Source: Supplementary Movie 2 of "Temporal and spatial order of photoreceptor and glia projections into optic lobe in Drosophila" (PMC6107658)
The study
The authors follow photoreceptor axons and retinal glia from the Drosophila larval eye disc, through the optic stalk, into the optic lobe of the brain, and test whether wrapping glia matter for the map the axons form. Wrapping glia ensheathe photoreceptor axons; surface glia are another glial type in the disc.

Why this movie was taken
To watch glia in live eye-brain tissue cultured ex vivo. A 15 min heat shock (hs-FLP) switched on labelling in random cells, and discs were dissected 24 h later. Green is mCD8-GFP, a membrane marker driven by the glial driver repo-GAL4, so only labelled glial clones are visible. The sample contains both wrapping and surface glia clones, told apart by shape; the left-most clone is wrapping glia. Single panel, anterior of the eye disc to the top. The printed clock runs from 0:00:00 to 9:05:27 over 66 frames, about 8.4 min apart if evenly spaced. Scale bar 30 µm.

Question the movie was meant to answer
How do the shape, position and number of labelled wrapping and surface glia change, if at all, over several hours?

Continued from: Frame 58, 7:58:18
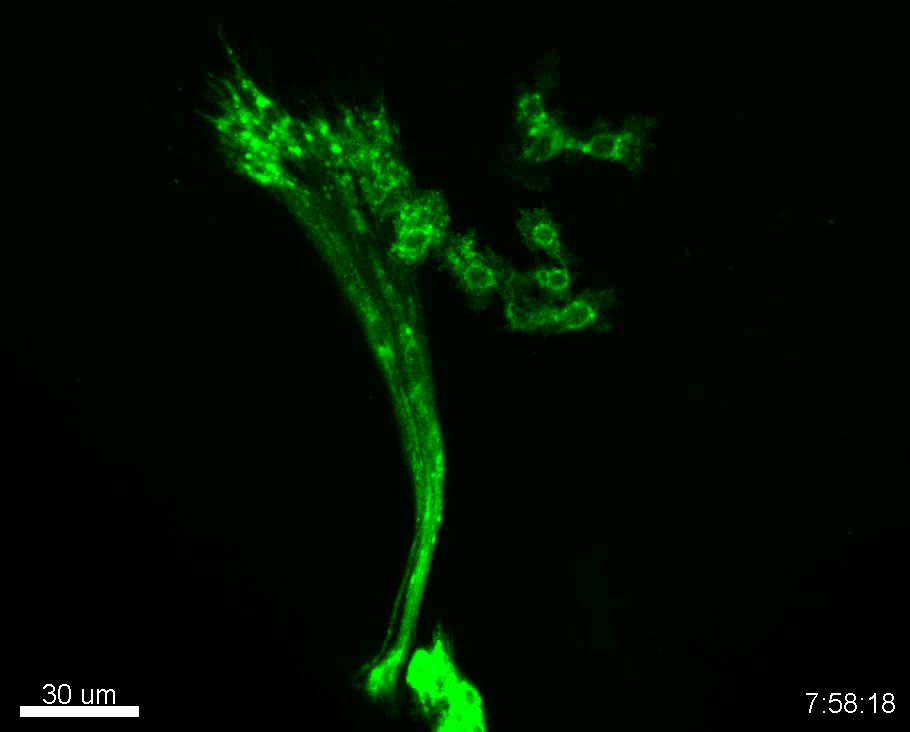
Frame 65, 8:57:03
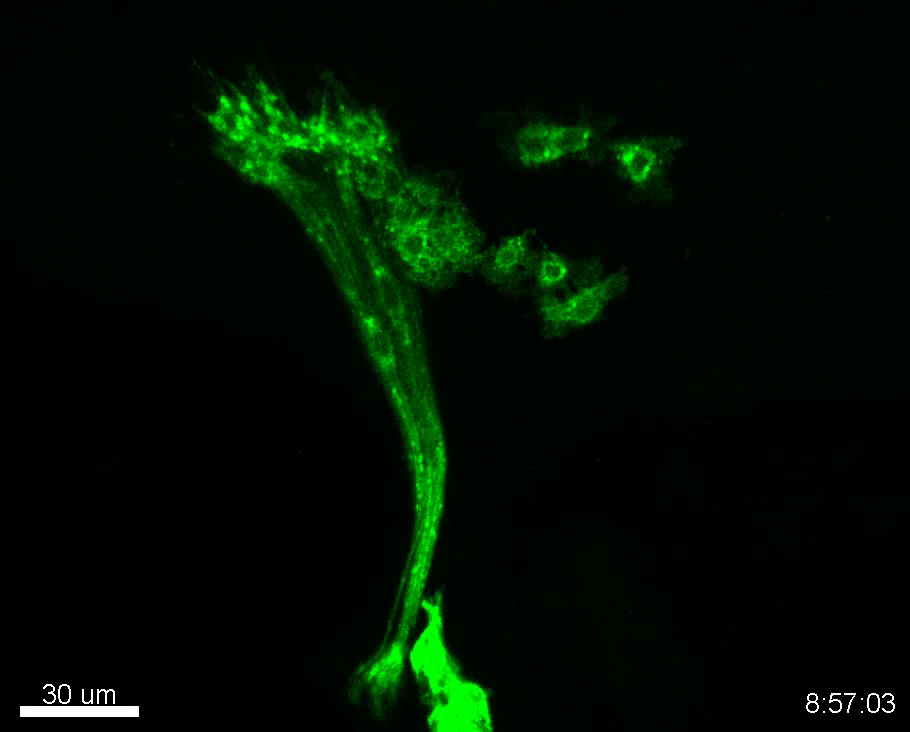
Nuclear travel inside the wrapping glia proves reversible. The middle-bundle nucleus, which had been sliding posteriorly, moves roughly 15 µm back toward the disc, in steps before about 8:15 and after 8:40. The left-most clone's nucleus stalls, then slips about 4 µm posteriorly after 8:40. Opposite movements in neighbouring bundles argue against tissue drift and probably reflect opposing motor forces. The clone's long anterior process withdraws by 8:40, so it was a transient probe rather than lasting anterior growth.

At the tract's edge, the cell that had left rejoins the cluster between 8:23 and 8:40, merging margins. The anterior daughter of the recent division follows the same direction: it spreads a sheet toward the tract by 8:23, then its nucleus moves about 10 µm that way. Its former trailing partner retracts its rear sheet.

The farthest presumed surface glial cell loses its bridge to its neighbours and moves about 9 µm away. Near the brain, the front of the glial group narrows and extends its tip about 8 µm along the stalk, while fine processes begin to fan from the broad end of the wrapping bundle. I see no clear division.

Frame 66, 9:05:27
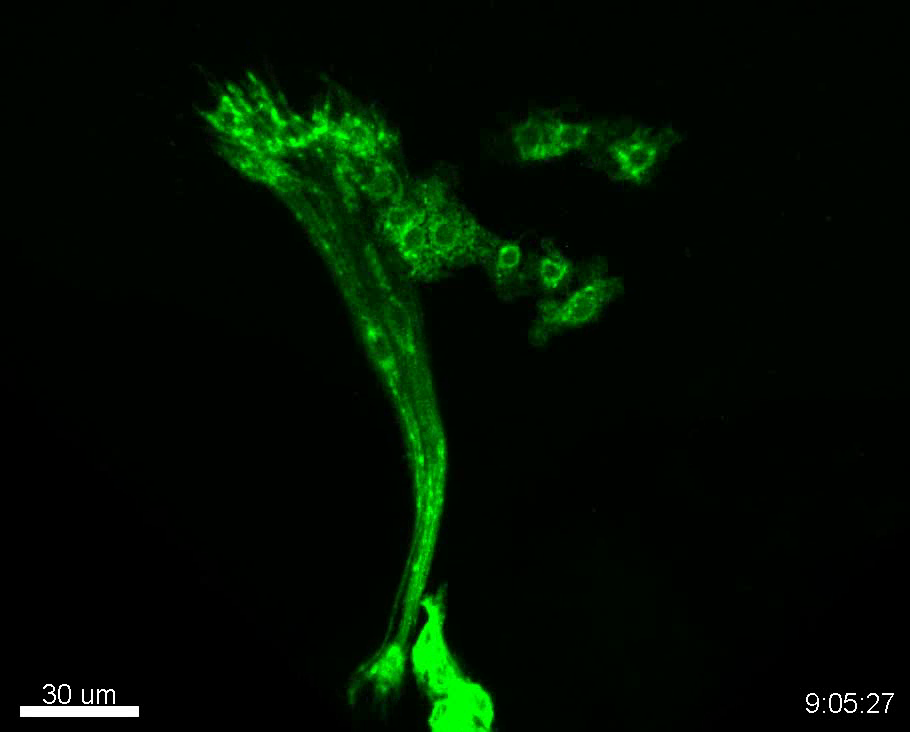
The free-moving glia finish as they have behaved throughout, remaking contacts while the wrapping glia keep their place. The tract-edge cells flatten, so three ringed nuclei now stand apart within their shared sheet, whose tapered margin meets or overlaps the anterior daughter. That daughter's nucleus stays put as its bright membrane ring tightens, and the former trailing partner extends a blunt lobe. The farthest presumed surface glial cell respreads, and a faint sheet again spans the gap to its neighbours, so the lost bridge was only a temporary separation.

In the middle bundle the nucleus may slip a few micrometres posteriorly; the left-most clone's stays nearly still.

Over nine hours, then, the left-most wrapping glia kept their brush in place and gained no lasting anterior length, but lengthened their posterior strand by about 32 µm in the first 2.4 hours, until it neared the neighbouring bundle's end; nuclei later shuttled inside. The less axon-bound glia migrated, swapped neighbours and divided at least three times, and I saw no clear wrapping-glia division. From other work, wrapping glia are postmitotic (PMC5042436). The contrast suggests that axon ensheathment accompanies directed extension without division, though subtype rests on shape.

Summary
From other work, retinal glia enter the eye disc through the stalk, opposite to photoreceptor axon growth; axon contact turns some into wrapping glia, which then send membrane back toward the brain (PMC7595039, PMC8722191). mCD8-GFP shows both behaviours here, though axons are unseen. The left-most wrapping clone kept its brush in place while its posterior strand advanced about 32 µm by 2:22, slowing as it neared the end of the neighbouring bundle, which had itself lengthened about 12 µm by 0:42. Nuclei moved inside the strands: the left-most clone's travelled more than 40 µm posteriorly after 5:18, while the middle bundle's reversed between 7:58 and 8:57.

Compact glia at the presumed stalk entrance opened flat margins between about 0:50 and 1:07 and moved anteriorly along the tract, often process first and nucleus second, with later reversals and exchanges of neighbours. Presumed surface glia spread beside the tract, breaking and remaking contacts. Less axon-bound glia rounded up and divided at about 0:08–0:33, 2:47–3:12 and 6:42–7:07, then respread and moved. Thus wrapping glia extended posteriorly while a mobile, proliferating population moved largely anteriorly.

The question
The movie answers this for one sample. Wrapping glia changed by progressive posterior extension: the left-most strand ends nearly 30 µm short of its neighbour at 0:00, is still advancing at 0:58 and 1:40, and runs beside the neighbour's broad end by 4:53. Its brush made only transient anterior excursions, and I saw no clear wrapping-glia division. Presumed surface and other less axon-bound glia changed shape repeatedly, migrated toward the anterior disc and increased through at least three divisions; paired daughter nuclei are visible at 7:07 and separated at 9:05. Exact counts per subtype are not possible, because cells overlap, several enter as a bright group near the brain, and subtype rests on shape. One cultured sample also cannot show how general this is.

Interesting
Wrapping membrane extends toward the brain while its brush gains no lasting anterior length. Slowing near the neighbouring bundle's end could mean the strand ran out of axon or met a stop signal in the brain; the extension is clear, the cause is a guess. Imaging labelled axons with the same clones would show whether the tip follows axons already there.

Nuclei shuttle inside wrapping glia, as nuclear markers have shown in cultured discs (PMC5042436). Opposite movements in neighbouring bundles argue against drift and could mean opposing motors. One cell body even crossed from the middle bundle to the left-most one and back (0:42–1:07, 2:05–2:22), so some may be cells migrating along or between bundles. Nuclear-RFP in single-cell clones, with dynein, kinesin or LINC-complex knockdown, would test this.

Glia divide after they begin migrating, and daughters resume movement. Migration and proliferation may therefore jointly populate the disc. I am confident of division from rounding, cleavage and paired rings, but not of subtype. Wrapping glia are known to be postmitotic (PMC5042436), so a histone marker with subtype drivers could test whether axon contact itself stops division.

Tract-edge glia leave and rejoin their cluster (5:52–6:34, 7:24–8:40). Reversible adhesion might keep the group together while cells sample axons; the movements are clear, the attraction a guess. Adhesion-molecule knockdown and laser ablation of neighbours would separate axonal from glial cues.

